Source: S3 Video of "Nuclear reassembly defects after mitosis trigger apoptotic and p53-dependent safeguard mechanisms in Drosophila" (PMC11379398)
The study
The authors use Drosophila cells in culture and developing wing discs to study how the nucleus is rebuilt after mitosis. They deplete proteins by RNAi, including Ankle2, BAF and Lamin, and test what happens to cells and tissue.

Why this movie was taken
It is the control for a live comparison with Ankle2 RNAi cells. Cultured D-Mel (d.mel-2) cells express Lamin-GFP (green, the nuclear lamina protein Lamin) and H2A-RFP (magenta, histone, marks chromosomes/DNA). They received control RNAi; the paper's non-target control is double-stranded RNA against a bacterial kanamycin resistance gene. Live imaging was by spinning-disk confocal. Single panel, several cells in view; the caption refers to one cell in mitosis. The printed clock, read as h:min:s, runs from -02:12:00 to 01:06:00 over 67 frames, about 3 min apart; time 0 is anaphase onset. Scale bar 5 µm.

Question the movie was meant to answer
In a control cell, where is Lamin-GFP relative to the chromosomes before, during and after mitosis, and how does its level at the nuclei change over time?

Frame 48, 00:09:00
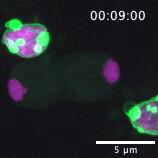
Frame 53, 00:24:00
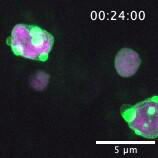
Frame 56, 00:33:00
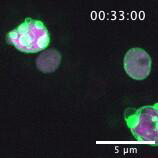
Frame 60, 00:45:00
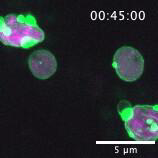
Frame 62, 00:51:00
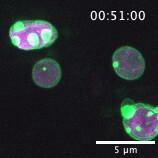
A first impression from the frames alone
Lamin fills the new nuclei before a distinct rim forms. Seen: Lamin-GFP rises across the whole H2A mass from 00:12, while a clear edge comes only at about 00:27-00:33 in the leader and about 00:42 in the sister. Established: lamins carry a nuclear localisation signal and can be imported after pores form. Inference: a sealed, import-competent envelope may exist 15 min or more before most Lamin polymerises beneath it, so nuclear Lamin level and lamina assembly would be separable steps. Lamin on chromatin, or a surface coat above and below focus, could look similar.

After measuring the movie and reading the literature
Lamin fills one new nucleus before lining it
In the one newborn fly-cell nucleus that stays in focus, the tagged nuclear-lining protein Lamin first appears spread across the nucleus and a distinct lining becomes visible about 10-15 minutes later; how it gets in was not tested.

No test of nuclear import, envelope sealing or lamina assembly can be run on this material; what follows is a count of one. After mitosis a cell rebuilds the protein mesh, the lamina, that lines its nucleus. In 1 of 2 daughter nuclei of the single dividing cell, tagged Lamin fills the nuclear image before an edge appears. It climbs from 12 min after anaphase; at 18-27 min its edge is no brighter than its centre (ratio 1.00-1.04), an edge is detected at 30 min (1.19), and it reaches about 1.4 by 36 min. Mean Lamin is near 88% of its peak before then. The sister agrees only in part: it reads 1.17-1.27 at 18-21 min, leaves focus at 24-27 min, touches a bright neighbour, and shows a clear edge by 45-51 min.

Is the early signal inside? A dark, nucleolus-like hole appears in Lamin as well as in histone, and is too deep to be colour leakage. A surface coat should not produce it. A modelled hollow shell would have an edge at least 1.9 times its centre. But the same cell's prophase nucleus, plainly lined, measures only about 1.3-1.7, so the model overstates the contrast and a thick section or projection is possible. The value of 1.0 still falls below the real lined nucleus. A reviewer asked why Lamin looked intranuclear in another cell, and the authors answered z-projection. That explanation is disfavoured here, not excluded. That S2B cell repeats the fill at 12-30 min but has little rim even at 60 min, so it does not repeat the timing.

The account I favour is an interior pool preceding most visible lamina. Cytoplasmic signal drains over the same minutes, and pores return by telophase in S2 cells, so import is plausible. Chromatin-bound Lamin would look similar. After Ankle2 depletion there is no fill, only patches, as either account predicts.

Caution also comes from the tag. Neighbours carry large Lamin-GFP bodies, the fusion was not rescue-tested, and endogenous Lamin already surrounds S2 daughters from late anaphase. A thin early lamina could be hidden: before 12 min compression alone gives a similar edge.

The paper prints 18 and 60 min frames and plots total nuclear Lamin without separating interior from edge. The nearest known result is human lamin A, uniform at early G1 and later peripheral; mouse lamin C behaves similarly. What is left as new is modest: the same order for a tagged fly B-type lamin, in one nucleus.

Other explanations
1. Interior Lamin bound to chromatin rather than imported and soluble: about 35%. FOR: fill coincides with H2A and avoids the hole; loss of Ankle2/BAF reduces Lamin recruitment. AGAINST: nothing decisive; soluble protein may avoid nucleoli, and a leaky envelope would also abolish fill.
2. Surface shell made to look filled by z-projection or a thick section, the authors' answer about S2B: about 20% for this movie. FOR: imaging depth is unstated; the prophase nucleus has lines across its face and a ratio of only about 1.3-1.7. AGAINST: ratio 1.0, hole in green, rim appearing later in the same nucleus; nuclei leave focus.
3. Focus change: explains much of the sister's delay; unlikely for the leader, whose area grows smoothly (460 to 727 px, 18-33 min), until its last frame dims.
4. Excess tagged protein overloading assembly: about 40% as a contributor (may act with the main account). FOR: large Lamin-GFP bodies in neighbours, bright spots in both daughters, fusion not rescue-tested, endogenous Lamin peripheral earlier. AGAINST: not testable here.
5. Codec artefact: explains the apparent edge at 12 min or before; too small for the 30-36 min rim.

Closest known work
Nearest: PMC7939549 (opened): GFP-lamin A in HeLa is uniform through the nucleus at late telophase/early G1 and moves to the periphery over about 200 min; describes import then peripheral assembly, citing Moir 2000. Same order; differs in lamin type, species and speed. Left as new: only the same order, in one well-focused nucleus, for a tagged fly B-type Lamin.
PMC8591896 (opened): lamin C nucleoplasmic in mouse telophase while lamins A and B1 are already at the envelope.
PMC13741955 (opened): B1 and B2 need farnesylation to reach the rim; B1 joins membranes before A-type.
PMC6003134 (opened): endogenous Lamin Dm0 meshwork around S2 daughters from late anaphase; pores reform by telophase. Same protein, and evidence against a rimless stage.
PMC11835388, PMC10353892 (opened passages): same group; passages read give no fill-then-rim timing.
PMC5974750 (abstract only): background.

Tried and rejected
Sister delay as biology: rejected (defocus, bright neighbour). Early rim at 12 min: not above the 6-9 min pre-Lamin control. Mass balance of cytoplasmic against nuclear Lamin: display scaling and nuclear depth unknown, not used. Tubulin exclusion in S1 as a sealing clock: too noisy and colour-contaminated. S1 BAF rim as an optical positive control: weak, variable between frames, and spoiled by segmentation after about 15 min. Model-shell threshold (1.9) as a strict cut-off: dropped, because the known prophase lamina measures only about 1.3-1.7. Absolute sizes: the mitotic cell spans about 6 µm by this movie's bar but about 10 µm in S1, so no micrometre values are used.

